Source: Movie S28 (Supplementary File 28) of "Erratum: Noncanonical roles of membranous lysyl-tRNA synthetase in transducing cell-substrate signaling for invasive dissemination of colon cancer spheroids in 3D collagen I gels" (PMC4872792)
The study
The authors change the level of lysyl-tRNA synthetase (KRS) in human HCT116 colon cancer cells, embed spheroids in 3D collagen I gels, and film their behaviour while testing signalling proteins.

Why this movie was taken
The series compares KRS-expressing spheroids and KRS-suppressed spheroids (clones 2-1, 2-3 and 5-4) stably transfected with ERK1/2, paxillin or both. Which condition this file shows is not stated. Spheroids were embedded for 3 h, then imaged, by the legend for another 24 h. Single grey transmitted-light panel, no fluorescent marker apparent; a spheroid is near the centre. The small clock starts at about 00:00 (hard to read) and ends at 001:22:59, probably days:hours:minutes, about 47 h, which does not match the legend. Scale bar 40 µm.

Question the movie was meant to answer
How do the spheroid's shape, edge and cells behave over time in collagen under this condition?

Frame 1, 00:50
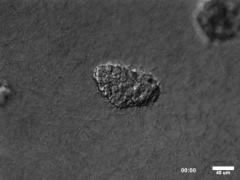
HCT116 colon cancer cells hold together here as a small spheroid inside a fibrous collagen I gel, and the cohesion between cells competes with their grip on the matrix. In other work HCT116 cells carry E-cadherin at their contacts [PMC5687732], while integrins bind collagen and recruit paxillin, which ERK1/2 phosphorylation helps release from adhesions as cells migrate [PMC5316197]; that turnover lets edge cells protrude, pull and leave. Lysyl-tRNA synthetase normally charges tRNA with lysine, but its membrane-bound form has been linked to tumour cell migration [PMC7073917]. The series asks whether restoring ERK1/2, paxillin or both lets KRS-suppressed spheroids disperse; which condition this file shows is not stated.

At the start of filming (the frame's own clock reads 00:00), about 3 h after embedding, the spheroid is still cohesive. Its cells are packed into a cobbled, oblong mass roughly 125 by 75 µm, and no cell has clearly detached into the surrounding gel. The edge is not inert, though: fine spikes radiate from several stretches of it, probably filopodia or retraction fibres, or collagen fibrils pulled taut by the cells; transmitted light cannot separate these. So the cells have probably begun engaging the matrix, without evident invasion yet.

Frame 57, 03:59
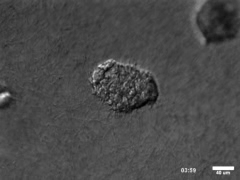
Over roughly the first four hours the spheroid remodels itself and spreads a little but does not disperse, so cohesion still outweighs traction. Its cells shift against one another, turning the tapered, oblong mass into a fuller oval: length barely changes, while the flank facing the single neighbouring cell bulges outward, width grows by about 10 µm and projected area by about 15%. Rearrangement or flattening of cells against the gel would explain this better than growth alone in so short a time. The rounded cell outlines also become harder to tell apart, perhaps because cells flatten against one another, though a small focus shift could contribute.

The edge stays active. Fine spikes appear and vanish around it, suggesting repeated probing of the collagen rather than a stable invasive strand. Late in the interval, cells at the end nearer that neighbour form a raised, angular lip bounded by a groove, probably edge cells spreading or sliding over others; they remain attached.

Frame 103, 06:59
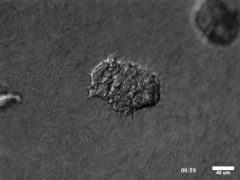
The spheroid's edge shifts from scattered probing to sustained, local attachment, while its cells still stay together. At the end facing the neighbouring cell, a thin spike appears by 04:29 and persists. By 05:59 it has become a blunt arm, and by 06:59 a broader projection about 10–15 µm long with a splayed tip, still continuous with the mass. This is probably one or two edge cells turning a filopodium-like contact into an actin-filled protrusion anchored to collagen. The margin beside it becomes concave, as expected when contractile edge cells are held between separate adhesion points, though local cell rearrangement could also do this.

A second tuft of spikes lengthens at the corner where the raised lip formed, and the lip has merged into a broader rim. A small round body persists at the concave margin, perhaps a bleb or debris. The neighbour also extends a process toward the spheroid, which then thickens, but they do not touch. This is early protrusion, not yet dispersal.

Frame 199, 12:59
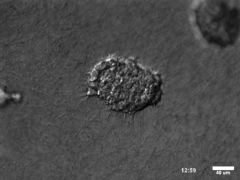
The spheroid keeps its hold on the collagen for six more hours without turning that hold into invasion, while the whole mass slowly broadens. The arm facing the neighbouring cell stays in place and attached. Its tip repeatedly changes between splayed and pointed, with fine filaments reaching past it by 12:59, but no cell body follows it out. Adhesions there are probably renewed about as fast as they release, or cell–cell junctions hold the follower cells back.

The margin behind the arm fills out and the flank facing the second spheroid moves out by about 6 µm, while the opposite lower flank stays put. Length grows only from about 134 to 139 µm, but projected area rises by about 10%. Cells are therefore probably rearranging and spreading or growing as a connected sheet, rather than being pulled out at the arm. Around the rim, spikes remain short-lived: one extends from the lower edge by 07:59 and has shortened by 08:59, while others appear at the far end. A groove increasingly sets off a band of edge cells beside the arm, perhaps flattened against the gel. The neighbour's process ends in a knob on a narrow neck, with no contact.

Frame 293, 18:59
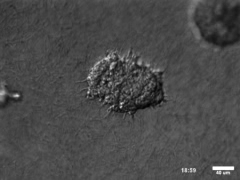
The spheroid loses its one established arm and spreads its matrix probing around much of the rim, still without releasing a cell. From 13:29 to 15:29 the arm behind its splayed tip rounds into a smooth body roughly 15 µm across. By 15:59 this body has pinched into two lobes along the arm, and by 16:29 the inner one can no longer be told from the mass; by 18:59 only a modest corner with fine filaments remains. An edge cell that let go, rounded up and divided could look like this, but so could a large bleb or a rounded cell being drawn back in, and no nucleus is labelled. A second rounded body just inside the margin is visible only around 13:59–14:29. The hold on collagen was therefore reversible.

From 15:29, and most clearly by 18:59, longer spikes form on the flank away from the arm, at the far end and along the lower edge, probably filopodia or tensioned fibrils. The grooved band of edge cells blends into the mass while a new groove crosses the lower middle, suggesting continued cell rearrangement. Projected area again grows by about 10%, mostly toward the second spheroid, so the mass expands while cohesion prevails.

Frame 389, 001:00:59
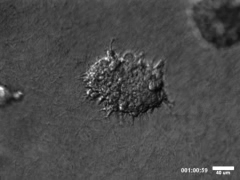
The spheroid moves from fine probing to coarser protrusion, with edge cells beginning to push lobes of cell body toward the collagen, though none has come free. On the flank facing the blurred second spheroid, tufts of spikes give way to blunt lobes by 22:59–23:59. One lobe then carries a thin process about 20 µm long by 001:00:59, while a thick finger appears at the nearby corner. This is probably actin-driven extension with adhesions lasting long enough to pull cytoplasm outward; the smoother, ring-like lobe may instead be a bleb.

These holds remain reversible. A lower-edge process lengthens from 21:59 to 23:59, then shortens, while a small knob at the far end becomes a branched extension. The central groove persists, suggesting a lasting fold or boundary between cell groups. A body inside the far end, elongated at 19:59, rounds up to roughly 15 µm by 22:29 and persists, perhaps a rounded or dying cell, or a vacuole; no division is visible. Projected area grows by about 17% in these six hours, to about 150 by 118 µm, so the mass expands as a whole while cohesion still holds.

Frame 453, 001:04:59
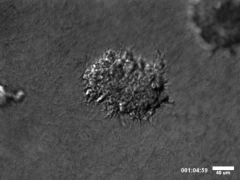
The spheroid keeps trading one protrusion for another, but its lower margin now begins to spread as a front. The thin process on the flank facing the second spheroid retracts within about 30 minutes. The lobe that carried it then rounds into a ring-like body by 02:59–03:59, beside the earlier ring-like lobe, and both look rougher and less distinct by 04:59. Loss of adhesion followed by contraction or blebbing would fit; rounding edge cells are an alternative.

Along the lower edge away from the neighbouring cell, by contrast, a ragged fringe builds gradually, reaching about 10 µm past the old margin, so several cells there are probably extending actin-rich protrusions into collagen together. Beside it, a smooth, slightly out-of-focus process roughly 25 µm long stands out from the margin from 01:29 and holds its place through 04:59, which suggests a lasting anchor. The branched extension at the far end also gains a thicker base, suggesting a reinforced hold, while the nearby finger gives way to fine branches. The round body inside the far end becomes irregular at 01:59 and then lies beside a second small body; division, fragmentation or overlap could each explain this.

The second spheroid puts out short processes by 04:59, so probing is not unique to this one. Projected area grows by about 10%, and no cell visibly detaches.

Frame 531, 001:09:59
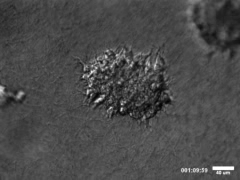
Edge cells on the flank facing the second spheroid now elongate outward, while the front along the lower margin draws back. By 06:29 the ring-like bodies are no longer distinct, and through 08:59–09:59 cells at that corner become tapered, with spikes at their tips, and that corner moves out by more than 10 µm. Renewed adhesion and contraction along the cell axis would explain this, and it favours transient blebs or rounding over dying cells. A neighbouring process lies almost along the margin from about 06:29 and persists.

The lower fringe instead gathers into a separate lobe beside a smoother rim. The long smooth process beside it beads at 06:29, is a single round body at the margin by 06:59 and is lost by 07:29, as expected when a tip lets go and the process contracts. Farther toward the far end, new processes emerge from the same margin by 06:59–07:29, and one becomes branched and persists, so retraction and renewed probing run side by side. The branched far-end extension shortens into a blunt corner, so its thicker base did not secure it. At the end nearer the single cell, a process emerges by 07:29 and reaches roughly 20–25 µm by 09:59.

No cell visibly detaches. The mass now measures about 170 by 130 µm, continuing its slow, cohesive expansion.

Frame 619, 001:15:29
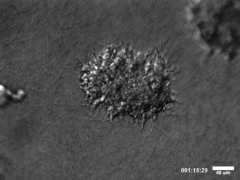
The spheroid now probes the collagen along most of its rim, and some protrusions last for hours, but it still holds its cells. The smooth rim along the lower margin breaks up from about 10:29 and is ragged with short spikes by 12:29, so edge cells there have probably resumed actin-driven protrusion. One process from this margin changes from a forked to a single tip but stays rooted in the same place, suggesting a renewed adhesion. The tapered cells facing the second spheroid also persist throughout, consistent with sustained tension between their anchored tips and the cells behind them.

Other holds fail: the long process at the end nearer the single cell shortens to a stub. Inside the far end, the place occupied by a rounded body since the previous evening becomes ringed by a groove from 10:59, perhaps a fold around a long-lived vacuole or dying cell; so long a stay argues against mitotic rounding. A different ring-like body, about 13 µm across, shows near the end facing the single cell only from about 10:29 to 12:29. That is brief enough for a rounded dividing cell, though a cell passing through focus would look similar and no daughters are seen.

The mass widens to about 180 by 135 µm, with projected area up by about 13% and the largest advance at the far end; no cell visibly detaches.

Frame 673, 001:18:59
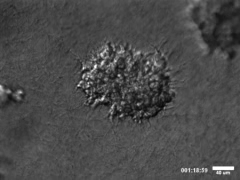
Edge cells at the far end and along the adjoining lower margin withdraw and round up, so the spheroid exchanges tapered protrusions for a smoother border. The rooted process on the lower margin shortens through 16:29 and is lost among short spikes by 16:59. Between 17:59 and 18:59 the pointed far-end corner becomes a rounded lobe, and the broadest tapered cell facing the second spheroid also looks rounder beneath its still-extended tip. Weaker adhesion with continued cortical contraction would explain this, though a focus shift probably sharpens the cobbled cell outlines.

Fine, straight filaments still project up to about 20–25 µm from the far end; they may be retraction fibres, filopodia or taut collagen. Toward the single cell, a thin filament lengthens from the upper margin and a blunt corner forms, so probing continues. The notch in the lower margin deepens.

The ringed inner body persists, and its place has held a rounded body for nearly a day, making ordinary mitotic rounding unlikely. The mass neither grows measurably over this interval nor visibly releases a cell; its steady expansion has paused.

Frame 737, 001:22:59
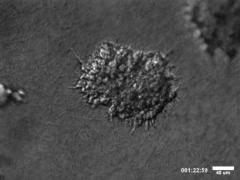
Edge cells on the lower margin regain a hold on the collagen, reversing part of the withdrawal there. Short spikes appear by about 19:29 and, with some turnover, give way over hours to a row of roughly parallel processes, the longest about 25 µm by 22:59; renewed growth along one stretch of margin suggests actin-driven extension along collagen, stabilised by adhesions. Toward the single cell, the thin filament becomes thicker and straighter, about 35 µm long, suggesting a tensioned process or bundled collagen. Facing the second spheroid, the margin draws into a tented corner from 19:59, while spikes farther along this flank shorten. The far-end lobe stays blunt, with only fine filaments beyond it, so cells there have not rebuilt their pointed corner.

The ringed inner body is indistinct by 20:59, without visible division, so its identity remains open. The mass measures about 187 by 141 µm at the end of the interval, only a few micrometres wider than at its start.

After about 47 h of filming, cells anchor and pull in many places, but no cell visibly leaves: this is persistent probing with slow cohesive expansion, not dispersal. That outcome alone cannot identify the condition.

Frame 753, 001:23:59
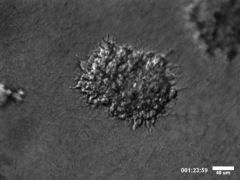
Edge cells redistribute their hold on the collagen within an hour, and the mass neither expands measurably nor visibly releases a cell. On the upper margin nearer the single cell, a rounded border sprouts a tuft by 23:29, which becomes a branched cluster about 10–15 µm long by 23:59. Actin-driven protrusion along several collagen fibrils would explain this, though fibrils pulled into view are possible.

Toward the single cell, the long filament is still extended at 23:29, then becomes shorter and fainter by 23:59 while its base widens into a small triangular sheet. The tip has probably released and been drawn back, although a focus shift could hide part of it. The longest lower-margin process also shortens and thickens, and the tented corner facing the second spheroid rounds off. At the far end, meanwhile, a straight filament reaches about 20 µm.

Cohesion still prevails at the end of filming, about 48 h after it began.

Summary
HCT116 cells probe collagen I individually but stay joined as a cohesive spheroid. Cell–cell junctions presumably hold them together, while integrin adhesions anchor their protrusions; neither is labelled. At the start, the mass is compact, about 125 by 75 µm, with short spikes. By 06:59 edge cells build one broad arm toward the single neighbouring cell. It persists at 12:59, rounds up by 15:29, pinches into two lobes at 15:59 and is largely lost by 18:59. Protrusion then spreads around the rim, and by 001:04:59 a ragged fringe and branched processes have formed. By 001:15:29 tapered cells and long processes cover most of the edge. Many withdraw by 001:18:59 and others regrow by 001:22:59, so holds on the matrix keep turning over.

Expansion runs through every interval up to about 40 h, somewhat faster in the second 20 h than the first. The mass reaches about 140 by 100 µm at 12:59, 160 by 125 µm at 001:04:59 and 180 by 135 µm at 001:15:29, then pauses and grows only slightly, to about 190 by 140 µm.

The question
The movie answers the behavioural question fairly clearly, but its meaning for KRS, ERK1/2 and paxillin only partly. The spheroid changes from a compact, cobbled oval (start) to a broader mass with a spiky, continually renewed edge (001:04:59, 001:15:29 and 001:23:59). Its edge cells protrude, anchor and retract, yet none visibly detaches over about 48 h. This is cohesive expansion with active matrix probing, without dispersal. Cells leaving above or below the focal plane could be missed. The condition is not stated, there is no paired control, and adhesion signalling is not visible, so neither KRS suppression nor rescue by ERK1/2 or paxillin can be inferred.

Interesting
First, projected area grows about 2.5- to 2.8-fold. If the spheroid enlarged equally in depth, that means roughly four- to fivefold volume, or about two doublings; flattening could give the same outline. Untreated, larger HCT116 spheroids grew from 303 to 358 µm in diameter over 48 h, less than a doubling of volume [PMC5687732], so spreading probably adds to growth here, although small spheroids may grow faster. I am confident of the expansion, not its cause. Confocal volumes with a nuclear reporter and a division blocker would separate these. The same reporter would show whether the arm's rounded body at 15:29, two-lobed at 15:59, was a dividing edge cell.

Second, the blurred second spheroid is smooth at 12:59 but has processes at 001:04:59 and a lobed edge by 001:23:59, roughly when the main spheroid coarsens. Both may need time to build adhesions or alter the collagen. Confidence is low to moderate, with two spheroids and one out of focus. Varying collagen density or blocking integrins or matrix proteases, with fibre imaging, would test this.

Third, the neighbouring cell, or small clump, keeps a knobbed process from 12:59 to the end with little advance. Junctions to a large spheroid may therefore not be the only restraint on movement. Confidence is low because it is cropped. Tracking isolated cells, with and without E-cadherin blockade of spheroids, would test it.

